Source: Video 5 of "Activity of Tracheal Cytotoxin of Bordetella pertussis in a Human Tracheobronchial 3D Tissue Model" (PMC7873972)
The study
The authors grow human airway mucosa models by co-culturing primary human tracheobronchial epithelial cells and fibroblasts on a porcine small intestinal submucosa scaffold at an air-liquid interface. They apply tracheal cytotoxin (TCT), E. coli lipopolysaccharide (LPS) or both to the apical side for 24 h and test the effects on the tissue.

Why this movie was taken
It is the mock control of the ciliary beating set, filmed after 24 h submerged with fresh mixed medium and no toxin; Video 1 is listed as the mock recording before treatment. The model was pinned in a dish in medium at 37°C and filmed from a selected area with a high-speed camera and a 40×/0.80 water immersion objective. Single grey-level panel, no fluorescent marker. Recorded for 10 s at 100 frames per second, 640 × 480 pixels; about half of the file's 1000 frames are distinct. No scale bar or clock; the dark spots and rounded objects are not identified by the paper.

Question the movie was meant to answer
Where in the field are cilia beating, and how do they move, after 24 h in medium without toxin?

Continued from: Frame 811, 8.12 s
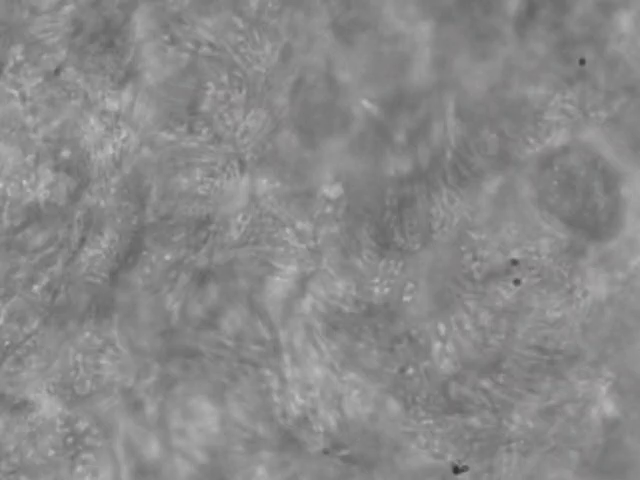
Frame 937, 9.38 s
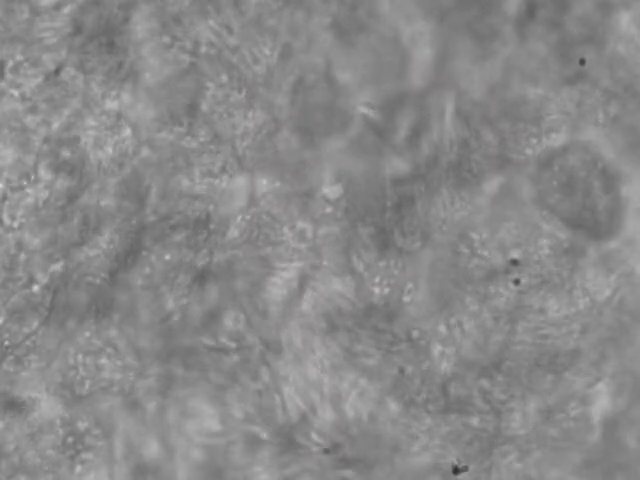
The third body leaves the tissue in view, and the surface it covered on the far side of the cleft is seen again. The veil over that ground thins after about 8.4 s and is gone by about 8.8 s, leaving a dense patch of sharp bright points. Similar points were there before the body arrived, so they are surface features uncovered and not debris newly brought in. They look somewhat crisper than before, perhaps because the tissue beside the cleft has shifted slightly in focus. With all three bodies gone along nearly parallel courses, no further large object crosses the cilia here.

The cells under the path beat after the passage as they did before it, so the cargo did not visibly stop or foul them.

Elsewhere, shafts in the lower central patch are long at 8.54 s, blurred at 8.75 s, curved at 8.96 s and steep again by 9.38 s, each from a different stroke. The upper-centre structure shows two short, diverging streaks at the end, so it is probably a small bundle rather than one cilium. The field still averages about 14.5 strokes per second.

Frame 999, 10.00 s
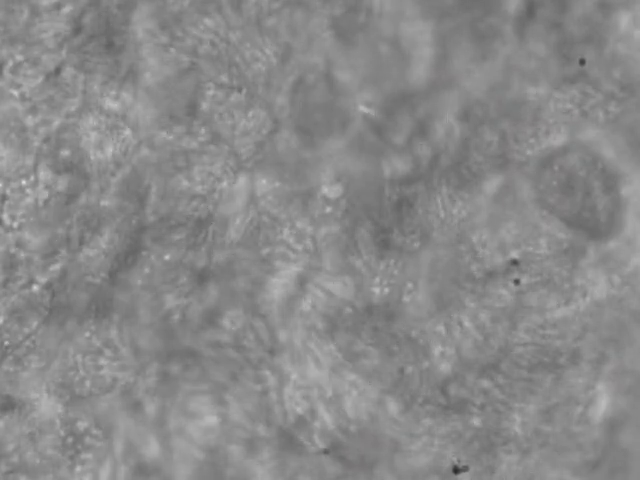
The ciliated cells are still beating at the end of the recording, with no patch visibly stopping. The upper-centre bundle is oblique at 9.38 s, curves by 9.59 s, shrinks to a short, upright point at 9.69 s and lies flatter again from 9.79 s, as expected of shafts bending over fixed bases. To the right of centre, near the bright point cluster, short, nearly parallel streaks sharpen by 10.00 s as the tall bundle beyond the dark ring fades, so neighbours remain out of step.

On the far side of the cleft, the dense bright points hold their general arrangement, as they did before the third body covered them. The rounded body and both quiet clusters stay in place.

This mock tissue therefore keeps beating over roughly three quarters of the field after 24 h in medium, at about 14.5 strokes per second on average and 9–18 from patch to patch. Beating loses a common phase beyond about the length of the upper-centre bundle, so no wave joins the patches. Three bodies were carried across in one direction, which shows a directed stream above the cilia, but stroke direction and the share of that stream driven by cilia remain unresolved.

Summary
Ciliated cells in this airway epithelium bear motile cilia on their apical surface. From other work, ATP-driven dyneins slide axonemal microtubules past one another, and the resulting bending pushes fluid and mucus. Here, shafts reshaped within fixed patches from the first second to 10.00 s, while the large rounded body and the paired points stayed put, so the tissue itself barely moved. Beating covered roughly three quarters of the field throughout, and no patch visibly stopped. The field averaged about 14.5 strokes per second, with most patches between 9 and 18; similar human tracheobronchial models averaged 12 ± 3 at 37°C (PMC8765404). The upper-centre bundle beat about 12.5 times per second and curved into an arc near 6.72 s, as expected of anchored, bending cilia.

Three out-of-focus bodies, probably mucus or shed cells, also crossed above the cilia on nearly parallel courses. A broad, faint one moved from beyond the lower central patch, over the central patch and past the upper end of the cleft (0 to about 8 s). A second passed the lower-left tuft (about 4.5–7 s). A compact third went from the lower central patch through the smoother area and over the cleft (about 5.95–8.8 s), at nearly twice the first one's pace. It briefly veiled bright points beyond the cleft, which were visible both before and after.

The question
The movie answers this largely. Cilia beat in the upper-centre bundle, the lower-left tuft, the smoother area, the central and lower central patches, the bundle beyond the dark ring and the ground beyond the cleft. The large rounded body, the cleft with the cluster beside it, and an island around the paired points show little or no beating. The motion is repeated bending over probably fixed bases. Each patch keeps its own rate, about 14 in the lower-left tuft, 15 in most of the smoother area and 16 in the lower central patch, so neighbours drift in and out of step. Common phase is lost beyond about one bundle length, and no wave joins patches; shorter waves within a patch are unresolved. Stroke direction is unresolved. Transport in one direction is seen, but its drive is not shown. The pre-treatment recording, Video 1, has a similar beating area and a slower rate of about 9 per second, so no loss from submersion is evident; it shows a different field, so the rate difference may not be an effect of treatment.

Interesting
First, the three bodies share a heading, while the patches beneath them have different rates and shaft directions. Cilia with a common effective stroke but no common timing could still drive one stream; I find that likely, but convection in the dish would also move everything one way. The slower body was the more blurred, and bead speed depends on distance from the cilia in nasal samples (PMC5510807), so height may explain the two speeds. Tracer beads at several depths, before and after stopping the cilia, would test this.

Second, the point clusters beside the cleft and beside the paired points stayed in place and scarcely flickered at beat rate, although beating cilia border them. They could be microvilli, ciliary bases or immotile cilia; I am fairly sure most points there do not beat. The cleft cluster softened in the second half, probably from a slight focus shift. Focal stacks, then acetylated tubulin and actin staining of the same site, could distinguish these.

Third, neighbouring patches beat at different rates, from about 9 to 18 per second. This could reflect differences in cell maturity, calcium or cAMP, or mucus load. Calcium imaging with beat maps of the same cells would help.

